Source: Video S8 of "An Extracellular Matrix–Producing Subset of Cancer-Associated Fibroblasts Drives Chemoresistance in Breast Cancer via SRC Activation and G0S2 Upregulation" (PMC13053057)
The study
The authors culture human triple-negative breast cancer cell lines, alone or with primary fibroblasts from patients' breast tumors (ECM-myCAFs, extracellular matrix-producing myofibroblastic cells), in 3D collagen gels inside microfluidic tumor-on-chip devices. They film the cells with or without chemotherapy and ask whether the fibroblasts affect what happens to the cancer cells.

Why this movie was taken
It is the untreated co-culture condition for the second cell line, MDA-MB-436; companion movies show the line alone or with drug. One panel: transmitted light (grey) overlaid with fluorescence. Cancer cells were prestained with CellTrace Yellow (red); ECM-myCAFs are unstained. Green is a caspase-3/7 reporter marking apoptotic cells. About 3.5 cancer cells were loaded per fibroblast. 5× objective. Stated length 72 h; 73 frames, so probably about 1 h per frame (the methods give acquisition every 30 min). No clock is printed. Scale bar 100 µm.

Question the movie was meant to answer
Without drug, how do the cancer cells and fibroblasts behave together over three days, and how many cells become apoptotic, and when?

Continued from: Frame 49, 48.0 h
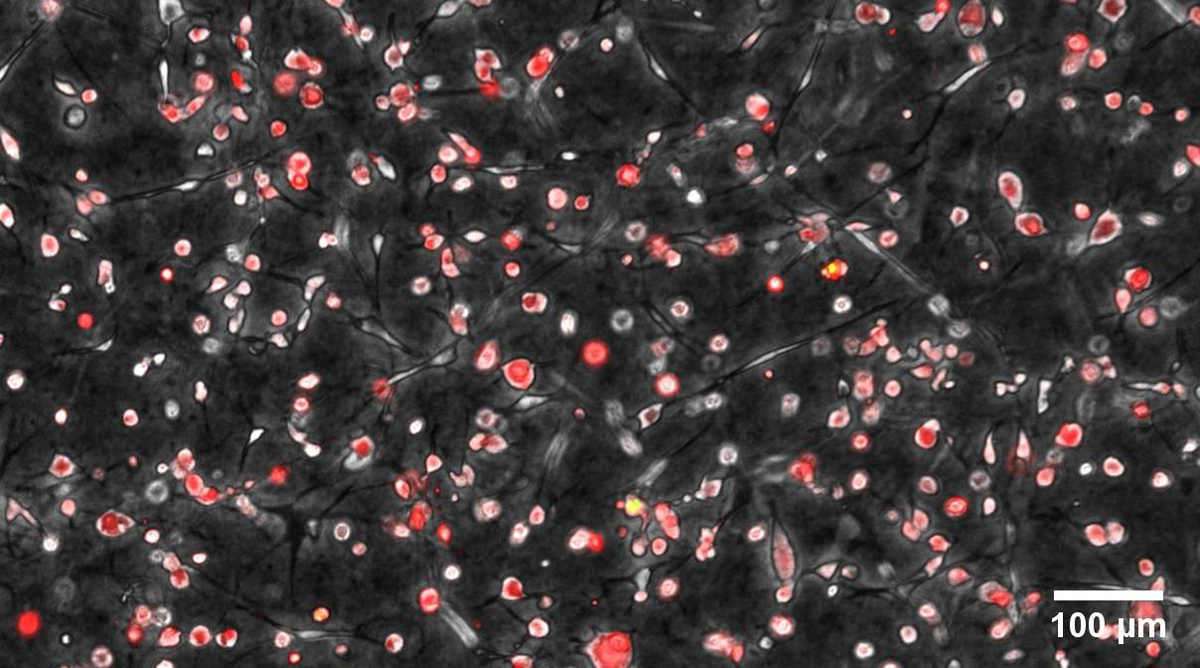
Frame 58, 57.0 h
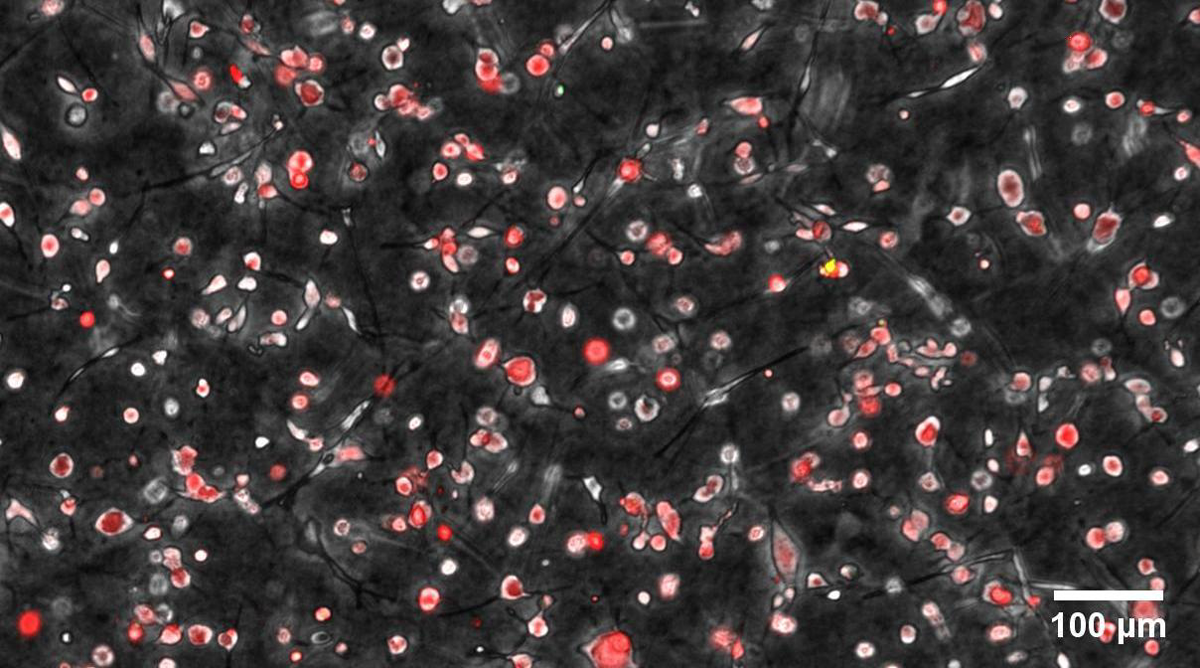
The ECM-myCAFs keep using shared routes: left of center, two spindle-shaped fibroblast bodies follow one strand in turn, the second covering about 80 µm between 50 and 57 h. Both pass across a bright cancer cell that stays put. That cell has no sharp outline and the fibroblasts overlie it without deforming it, so it probably lies at another depth; its stillness says little about whether fibroblasts can tow cancer cells they touch. Just below, an angular cancer cell rounds up by 50 h, then stretches by 56 h beside the strand these fibroblasts now occupy, another reversible shape change that fits local contact or traction.

In the lower-central cluster, the dying cell's caspase signal drops between 49 and 50 h and is faint by 52 h, while its neighbors survive. The unstained spindle reaches that cell at 49–50 h, just as the signal falls, so it could be helping clear remnants, as fibroblasts can elsewhere (PMC5712531). Yet a stained remnant stays in place at 56 h, so complete engulfment is not seen, and reporter leakage or breakdown is equally possible.

At upper center, a small cancer cell that had been changing shape becomes caspase-positive at 49–51 h, then a compact pale body by 53 h, probably another apoptosis. Farther up, a tiny CellTrace-negative body begins to light at 55–57 h and may be debris. The lower-left signal is nearly gone; the one right of center remains lit after roughly 18 h. Baseline apoptosis remains rare.

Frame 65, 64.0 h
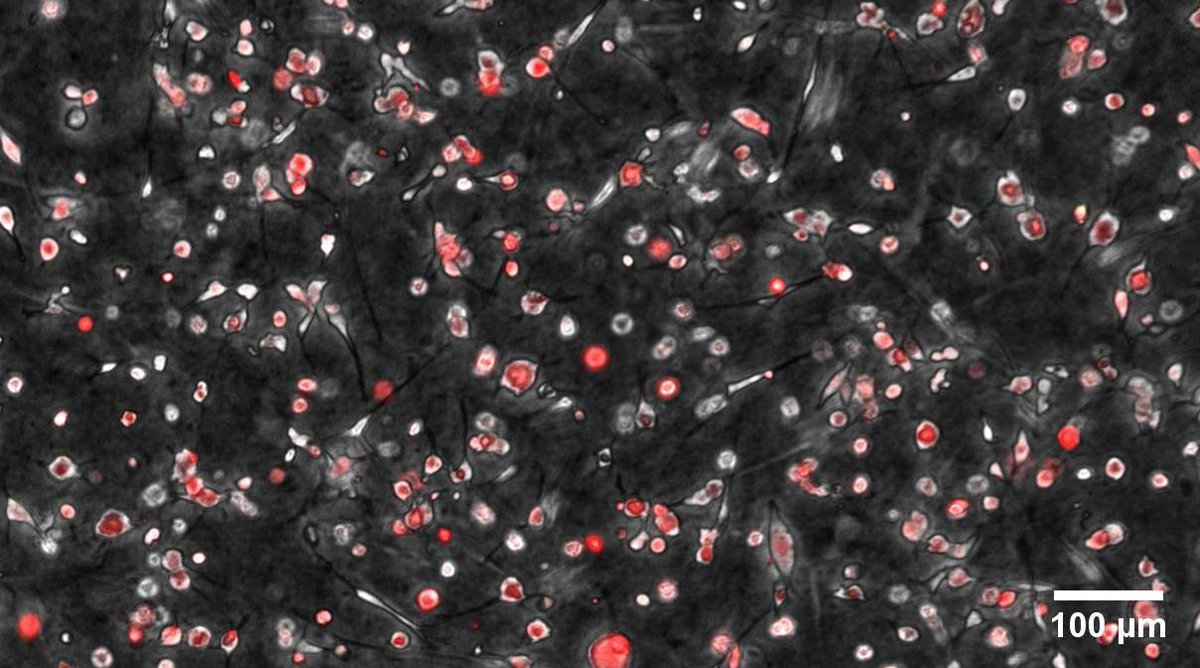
Three cancer cells die near 62 h, far apart from one another. At left, a teardrop-shaped cell lengthens by 59 h, becomes thin and irregular by 60 h and compact by 61 h; it is caspase-positive at 62 h, broken into small pieces at 63 h, and an unlit remnant at 64 h. Shape change before detectable caspase activity suggests it was already failing, though the lengthening may have been ordinary movement. Unstained bodies lay against it near 55 h but none clearly touches it as it fails. At upper left of center, another cancer cell collapses between 61 and 62 h, losing CellTrace as it lights, and is dark by 63 h; at 64 h a slender unstained cell, probably a fibroblast, touches the pale remnant, perhaps to clear it. At far right, a small cancer cell that shrank by 60 h is caspase-positive from 62 h. By contrast, the dying cell right of center fades out by about 62 h after roughly 21 h lit, while a stained cell remains beside it. Speeds between 62 and 64 h are uncertain, because the culture changes unusually much there and CellTrace dims abruptly, probably after a pause in recording.

Left of center, slender cells converge into an X-shaped junction by 63 h. It is a mixed meeting point: an unstained fibroblast spindle reaches a faintly stained cancer cell that has been elongated there for hours, and a second cancer cell stretches toward them from 62 h and joins, probably guided by contact or tensed collagen.

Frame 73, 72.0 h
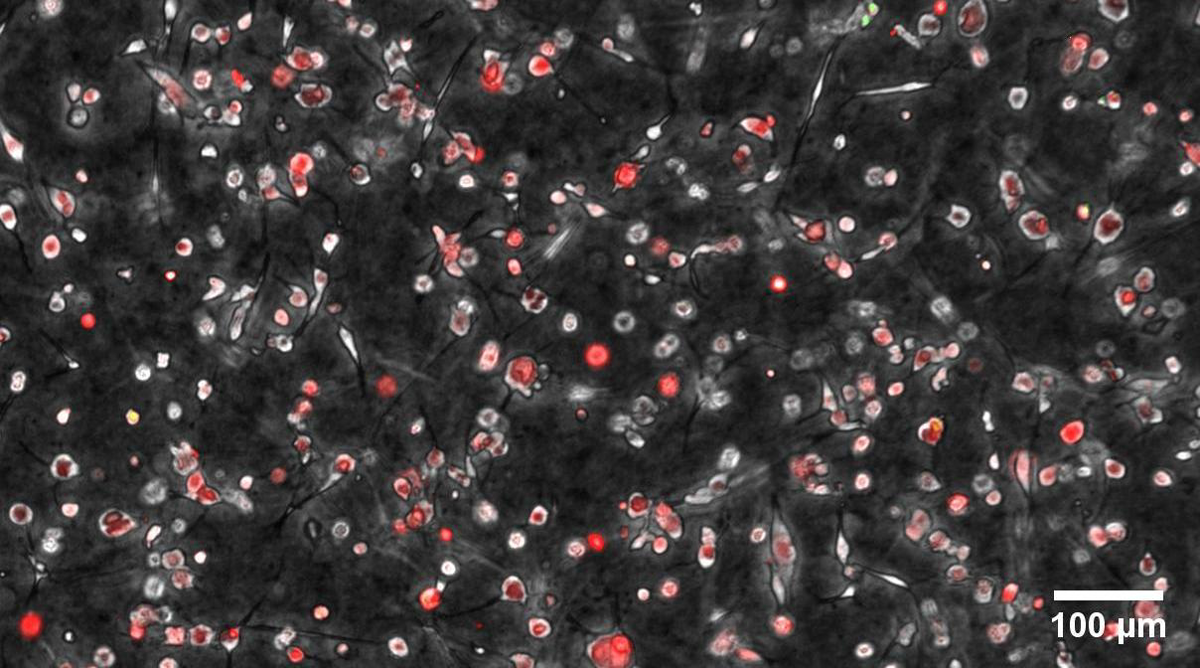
The untreated co-culture ends as it ran: restless ECM-myCAFs, mostly living cancer cells and scattered apoptosis. The X-shaped junction comes apart by 72 h as its fibroblast spindle moves down and away and a cancer cell that had rounded up inside it separates again, so even dense meeting points between the two cell types are temporary. At upper right, a fibroblast glides about 60 µm and elongates. Below and left of the center, a cancer cell in a loose cluster draws out by 68–69 h as an unstained spindle settles against it, again fitting contact guidance or traction. CellTrace is now weak in many cells, so a pale elongated cell can no longer be called a fibroblast on lack of stain alone.

One small cancer cell at left shrinks and is caspase-positive by 67 h, and a larger one at right contracts and lights by 72 h, while the far-right one stays lit. At upper right, a group of faintly stained cells draws in at 68–69 h and two caspase-positive pieces with little CellTrace appear there from 70 h; these could be a dying cancer cell that has lost its dye, a fibroblast or engulfed debris. Several round, brightly stained, unlit bodies hardly move, so they have probably divided little, though viability is uncertain and some lie out of focus. Fibroblasts thus repeatedly accompany shape changes without widespread killing; whether they protect cancer cells requires the companion conditions.

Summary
ECM-myCAFs and MDA-MB-436 cells share a collagen gel in which the fibroblasts form a shifting network and some cancer cells adjust to it. At 0 h most cancer cells are round, beside spread, branched fibroblasts. By 5–12 h some polarize, and a few slide along fibroblast processes, which probably act as tracks or align collagen. From 12 to 39 h the fibroblasts spread, condense and glide, while nearby cancer cells stretch, gather or round up again, fitting contact guidance or traction. Strands present at 33 h are largely gone by 48 h, and a mixed junction of fibroblast and cancer cells formed by 63 h comes apart by 72 h. Most cancer cells stay near their starting positions. Apoptosis strikes single cells throughout: cells activate caspase near 4, 5, 13, 21, 22, 24–26, 33, 34, 38, 42 and 49 h, three near 62 h, and others by 67 and 72 h. CellTrace is steady for the first 26 h, then dims partly in abrupt, widespread drops at 26–27 and 62–63 h. Division shares dye between daughters without lowering the field total, so this loss is mainly imaging, bleaching or leakage, not a measure of proliferation. The culture also changes unusually much at those steps, so recording probably paused and late times are approximate.

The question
The movie answers partly. Without drug, the fibroblasts remodel constantly, and cancer cells near them often change shape or sometimes move, without widespread death. Only a few caspase signals are lit at once among hundreds of cells: about two at 19 and 33 h, three at 48 h and about five at 72 h. About sixteen cancer cells probably become apoptotic in total, roughly five in each of the first two days and six in the third, so there is no synchronized wave and no clear trend. This is an estimate, because some signals last an hour, some lack CellTrace, a few appear in cells that survive, and non-apoptotic death is not reported. The companion movie of the cancer cells alone also shows only scattered caspase signals, but one field of each cannot show whether fibroblasts raise or lower death; that needs replicate counts and the drug movies.

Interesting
First, the caspase signal lasts from about one hour to about a day. The longest belongs to a small body that lit at 4 h against a larger cancer cell and stayed lit until about 28 h while that cell survived; cancer cells may hold or engulf some remnants. Two dying cells are touched by unstained, probably fibroblast, cells as or after their signal falls. I am confident of the variation, not its cause. Faster imaging with a membrane-integrity dye and labeled fibroblasts would separate leakage from engulfment.

Second, cancer cells repeatedly stretch and round up as fibroblasts rearrange, as in the large lower-right cell, which spreads by 12 h, is round by 19 h and is elongated again by 26 h. Fibroblast traction may control their shape reversibly. Confidence is moderate: in the companion movie without fibroblasts, some stained cells also extend long, branched processes, so cancer cells can polarize alone and not every process here need belong to a fibroblast. Collagen reflection imaging with local ablation of a labeled fibroblast process would test it.

Third, several round bodies keep bright CellTrace and barely move for 72 h while many cells dim. They could be a slow-cycling, possibly drug-tolerant subset, or dead without caspase activity; some lie out of focus, which also hides their shape. Persistence is clear; dormancy is a guess. A cell-cycle reporter plus a viability dye, followed by drug, would distinguish these.

